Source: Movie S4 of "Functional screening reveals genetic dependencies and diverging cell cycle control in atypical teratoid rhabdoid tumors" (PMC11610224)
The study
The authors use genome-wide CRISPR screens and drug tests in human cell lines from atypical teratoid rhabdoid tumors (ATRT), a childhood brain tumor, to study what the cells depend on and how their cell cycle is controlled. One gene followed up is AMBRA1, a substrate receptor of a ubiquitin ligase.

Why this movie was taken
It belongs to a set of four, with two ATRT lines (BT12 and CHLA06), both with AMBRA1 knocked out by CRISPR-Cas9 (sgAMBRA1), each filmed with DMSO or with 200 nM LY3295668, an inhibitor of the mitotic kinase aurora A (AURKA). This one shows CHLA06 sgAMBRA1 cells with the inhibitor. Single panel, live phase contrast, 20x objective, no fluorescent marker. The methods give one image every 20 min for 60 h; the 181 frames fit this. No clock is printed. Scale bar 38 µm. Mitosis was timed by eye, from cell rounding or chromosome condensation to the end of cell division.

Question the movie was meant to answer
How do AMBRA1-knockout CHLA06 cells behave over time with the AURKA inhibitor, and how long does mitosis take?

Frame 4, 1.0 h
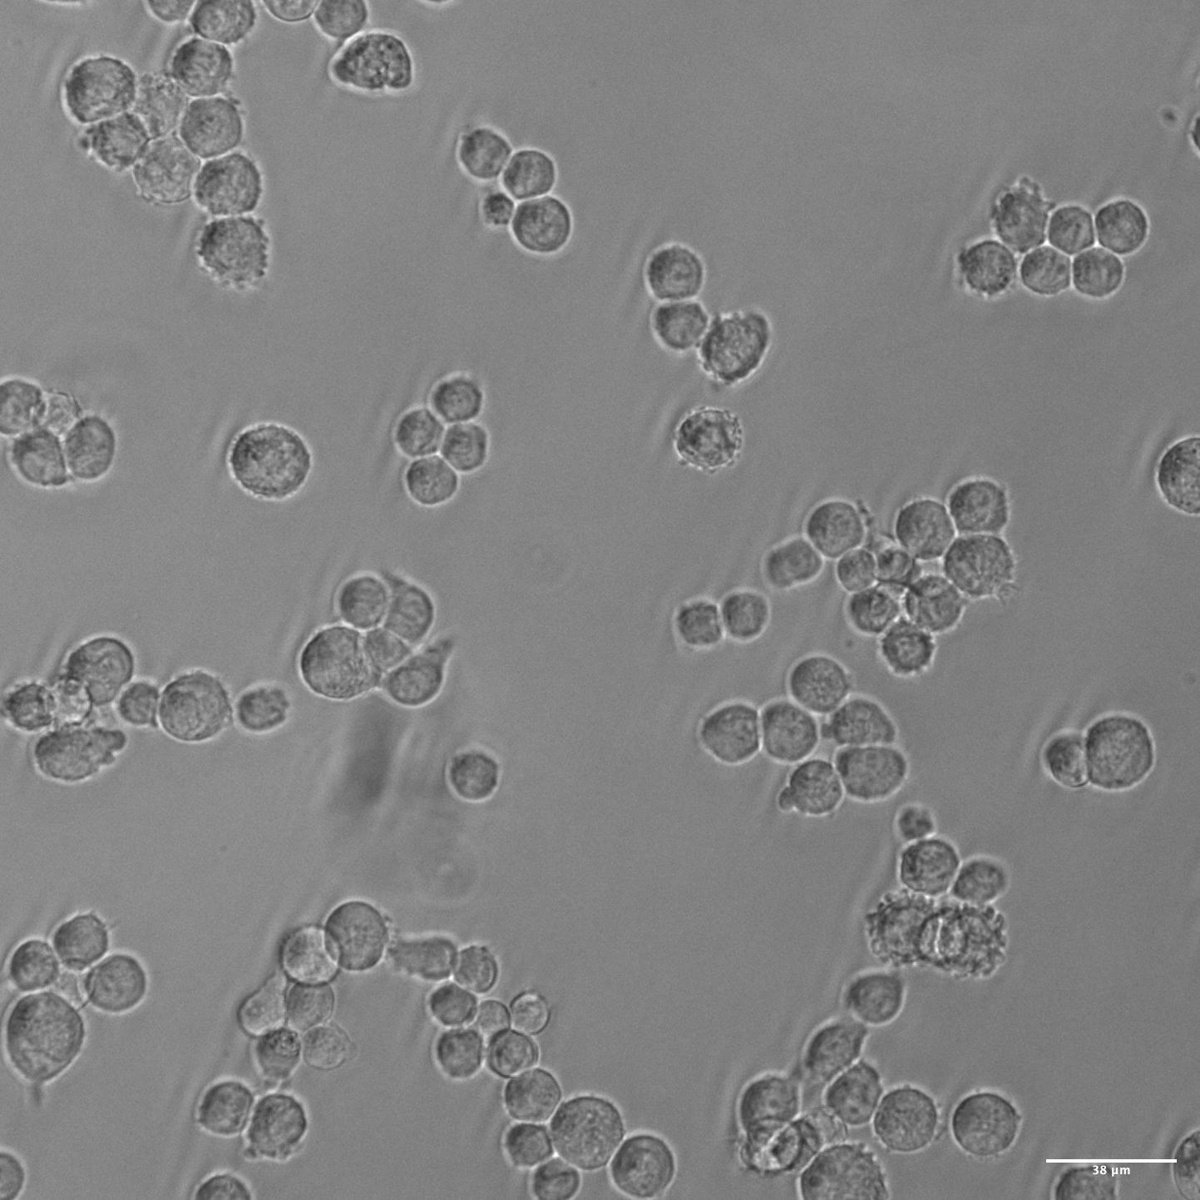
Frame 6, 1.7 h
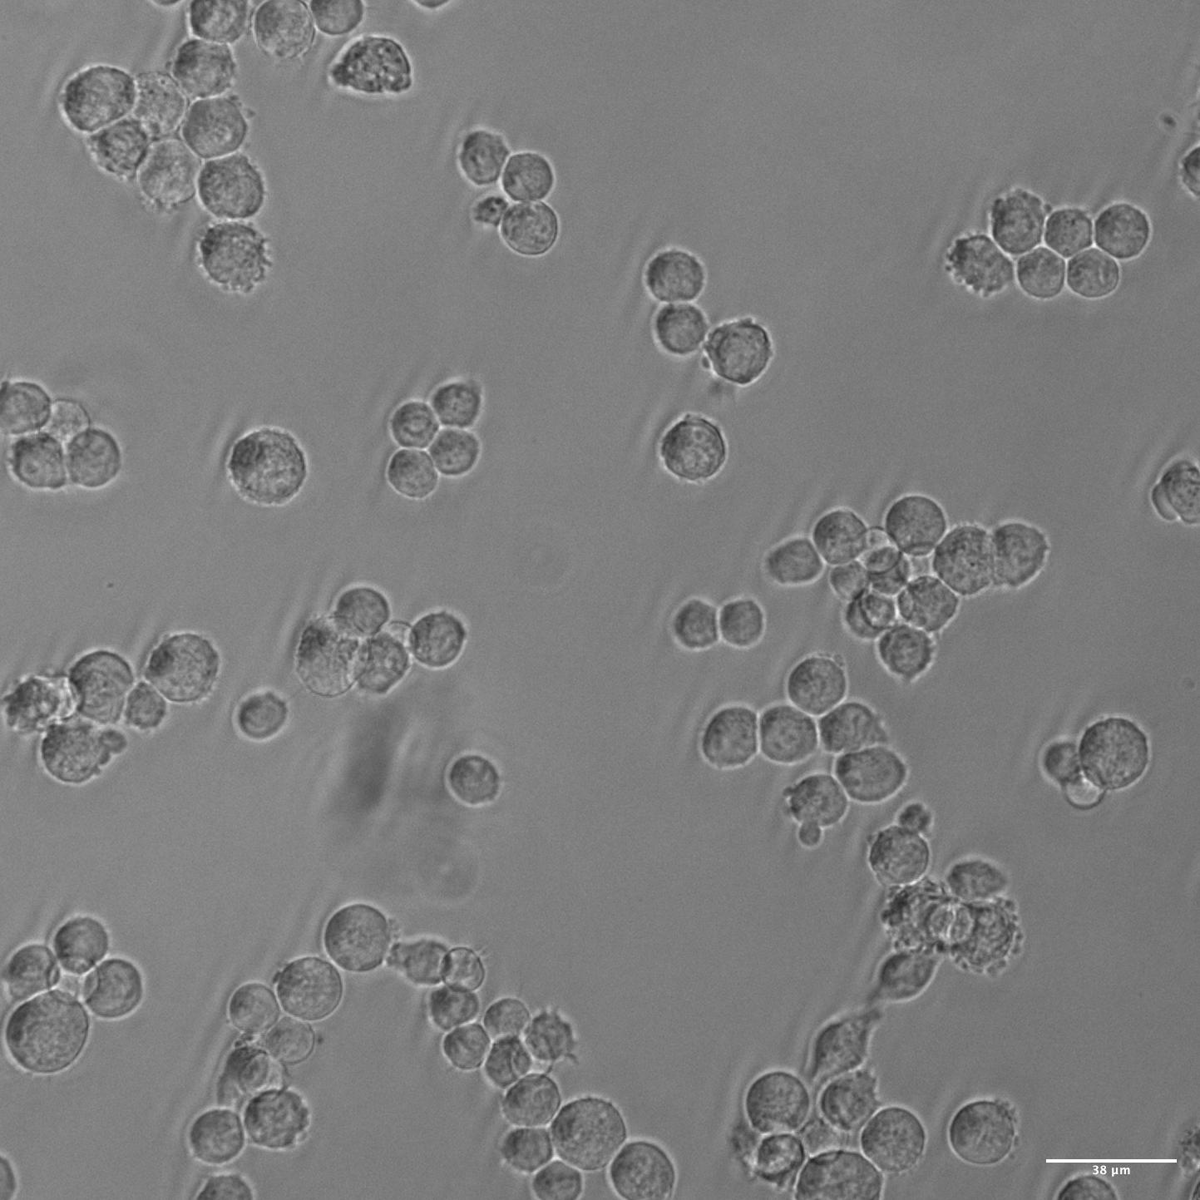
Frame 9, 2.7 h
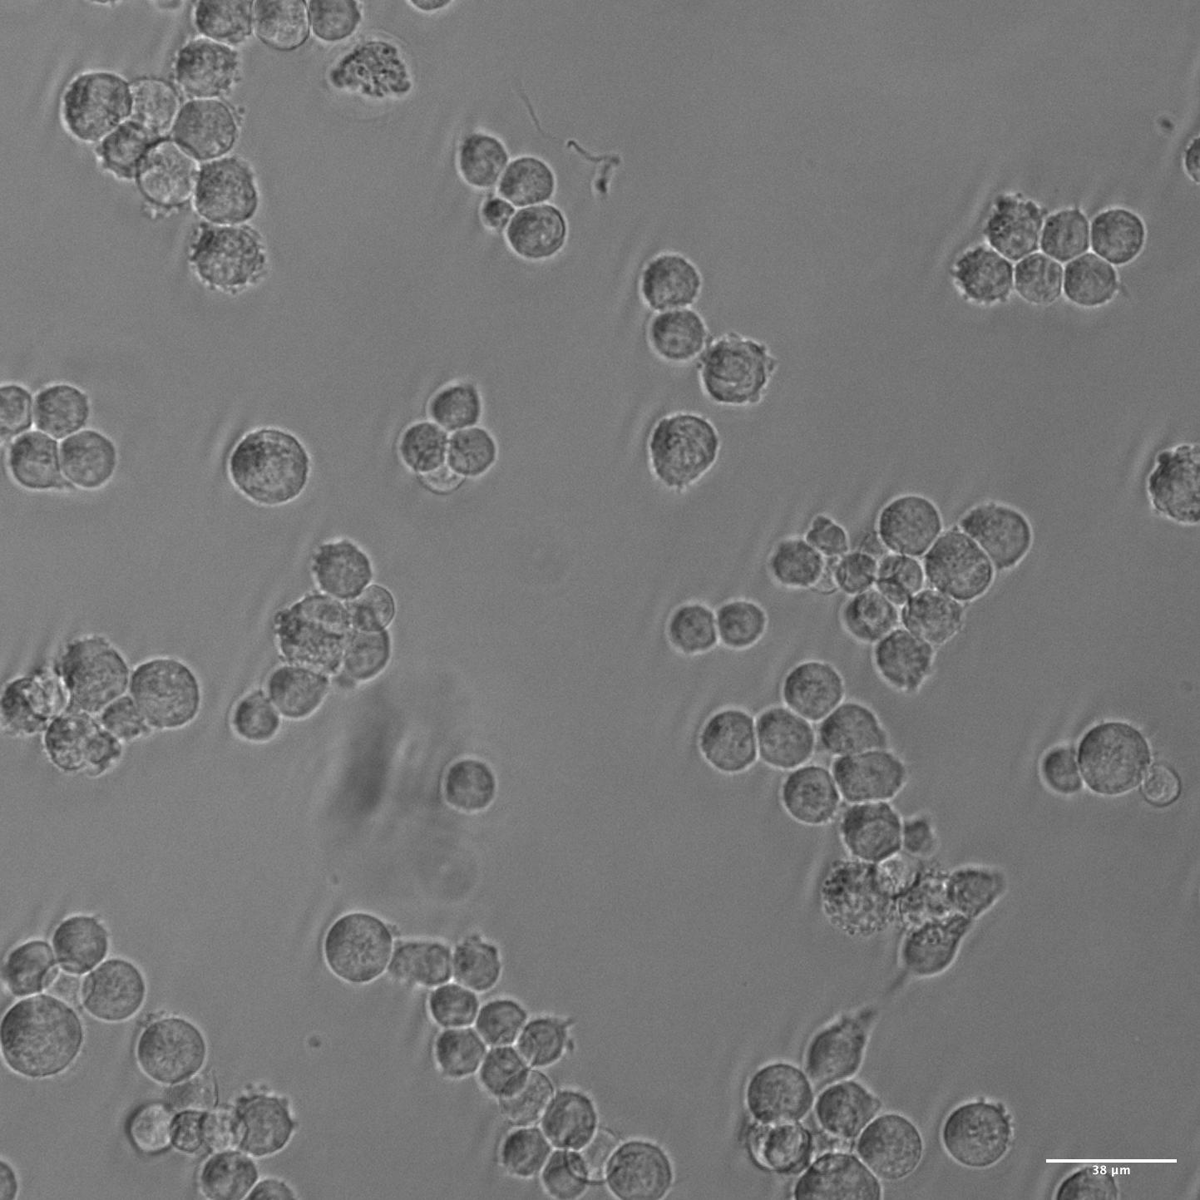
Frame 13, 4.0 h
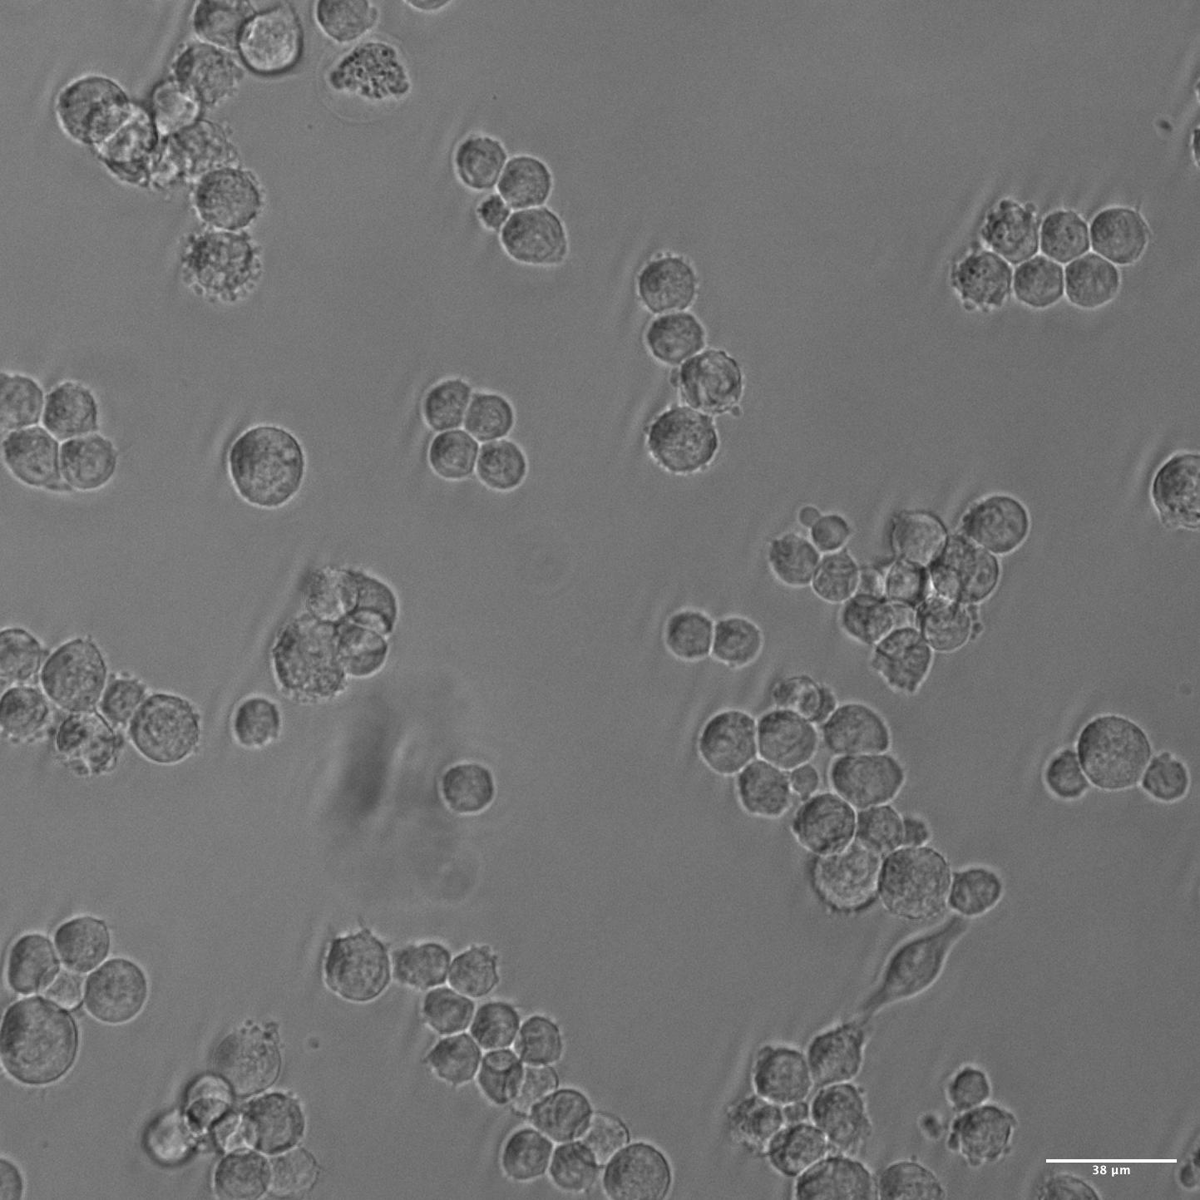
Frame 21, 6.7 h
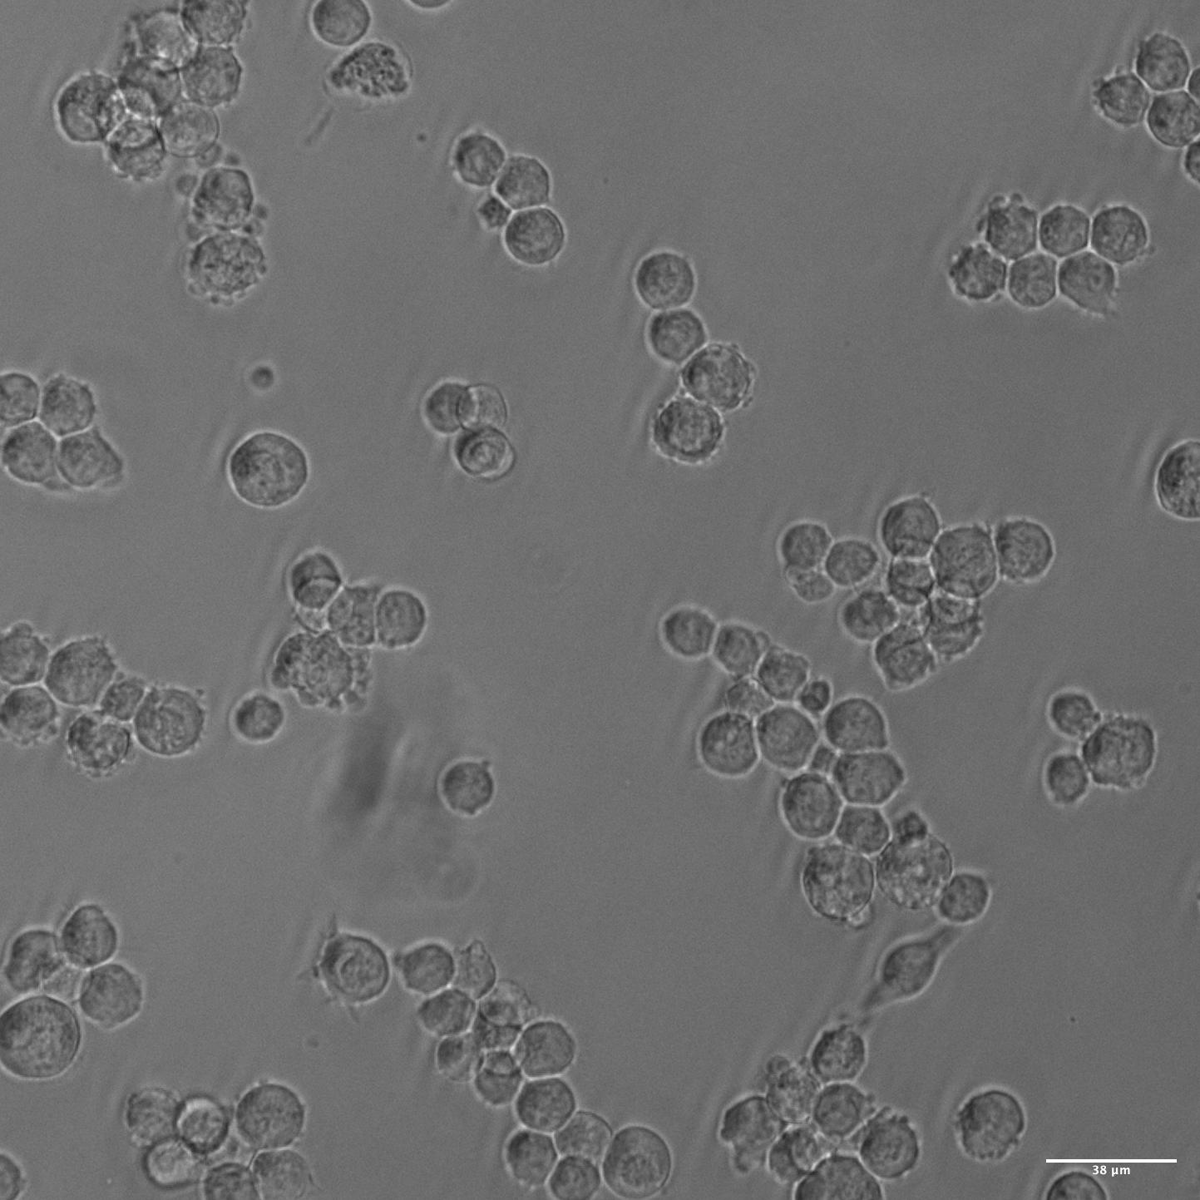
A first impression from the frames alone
Failed mitotic exits arrive as an early burst, and the timed mitoses are all similarly short (about 3-4 h). At least nine CHLA06 cells throw out large lobes between 3.0 and 5.7 h, most of them round and smooth beforehand, and several become single again. The three cells timed from loss of the nuclear outline take about 4 h, 3-4 h and about 3 h (the last erupts at 11.0 h), although they differ greatly in size. A checkpoint held by random attachment errors should give a broad spread of durations. A narrow delay ending in cortical upheaval would suggest a timer-like exit, or a checkpoint satisfied late by a poor spindle that then misdirects the furrow. The early burst could be cells that were in or near mitosis when the drug took effect. The similar durations are an inference from three cells.

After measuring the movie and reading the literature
Early failed divisions seen; uniform timing not shown
Soon after filming starts, eight or nine drug-treated tumour cells bulge violently as they seem to leave a stalled division, but only two could be timed fully, and the authors' own plot shows that stalls in this condition last anywhere from about 1.5 to 10 hours.

CHLA06 cells lacking AMBRA1 were filmed with an aurora A inhibitor. The first reader claimed that failed mitotic exits come as an early burst and that the stalled mitoses are all about 3-4 h long. The first is visible; the second is not supported. The deciding tests, a DNA or cyclin B1 reporter and the drug-treated BT12 movie, could not be run, so mitosis and its mode of exit are inferred from cell shape.

Between 3.0 and 5.7 h, eight clear cells and one probable cell, round and smooth, throw out large lobes within one 20-min interval. Four of the eight are one round cell again within an hour, and one is seen to regain a nuclear outline. The others do not all agree: one shrinks and fragments, one leaves a small detached body, and two are unresolved.

An automatic search for lost round outlines finds nine large-cell losses in the nine frames 10-18, six in the next sixteen and nine in the next twenty-seven. Cells also become fewer, so the early excess is about two-fold per detected cell. Across all sizes, the early share is 13 of 41 here and 4 of 14 without drug, so this count does not show that the burst is drug-specific. By eye, the untreated movie shows two-daughter divisions after about an hour of rounding and no lobed cluster.

Only two of the eight can be timed: 4.0 h and 3.3 h. The huge cell has no clear start and could be 3 or nearly 10 h. A further cell keeps a round outline for about 7 h, but neighbours overlap it after the first two hours and its end is not clean. At least four burst cells were already round in the first focused frame, so their times are lower limits.

The ordinary reading fits best: the drug delays cells in early mitosis for a variable time, after which cleavage fails. Cells already in mitosis at the start exit together and look like a burst. This is inferred; handling effects are not excluded.

Fig. 8B of the source paper already plots this condition with the widest spread, about 1.5-10 h. It does not separate failed exits from divisions. The lobed exit itself is known: with another aurora A inhibitor, U2OS cells spend 150-200 min in prometaphase and return to one cell, often after repeated blebbing; HeLa slippage with aberrant cytokinesis is also reported. What remains is a caution for one field: some reported mitotic durations may be times to a failed exit.

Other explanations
(1) Timer-like exit with narrow durations. For: 4.0 and 3.3 h in cells of different size (n = 2). Against: broad Fig. 8B and the 6.7-7.0 h candidate (with limits). About 8%.
(2) Checkpoint satisfied late, then a misdirected furrow: fits the lobes and the small detached body. Not separable from slippage here; it concerns how cells exit and can hold together with the best explanation.
(3) Death: plain for the upper-left neighbour at f21-24 and possible for the central-right top cell, not for the 4 of 8 that re-round. About 7% for the burst as a whole.
(4) Handling, refocus or warming synchrony: frame 1 is defocused and cells look freshly settled. S3 shows no lobed cluster by eye, but its automatic share of early losses is similar (4 of 14 against 13 of 41) and its clumping differs, so it is not excluded. About 10%.
(5) Interphase blebbing: seen at the right-edge cell f6 and an upper-left cell f26-34; does not fit the round, smooth burst cells.

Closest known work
Nearest: PMC4171625 (opened), MLN8237 in U2OS, phase contrast. Mitosis about 300 min at 50 nM against about 80 min; at high dose prometaphase averaging 150-200 min, then no division and return to one large or multinucleated cell, 'often preceded by repeated blebbing movements'. Same: delay, blebbing, single-cell outcome. Differs: drug, cell line, synchronised cells, AURKB also inhibited at high dose.
PMC13042919 (opened): alisertib causes slippage in Eg5-arrested HeLa, scored as aberrant cytokinesis or multinucleated.
PMC8345130 (opened): LY3295668 in Merkel cell carcinoma; mitotic arrest and apoptosis, no single-cell timing in passages read.
PMC4496220, PMC5711930 (abstracts only): slippage after other Aurora or PLK1 inhibition.
Left as new: only the cell line, genotype and drug combination.

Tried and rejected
Uniform timer: not supported (n = 2 clean durations; broad Fig. 8B). Large round cell near (265,540), round until about 37 h, then dying: not used as a long mitosis, since nucleus-like structures are visible inside it. Right-edge cell: not a mitosis. BT12 comparison failed: pictures unavailable, detector stopped before S2. By-eye census after f34 failed. The automatic count was meant to prove an early drug-specific burst and does not: shares by f18 are 13 of 41 (drug) and 4 of 14 (DMSO).

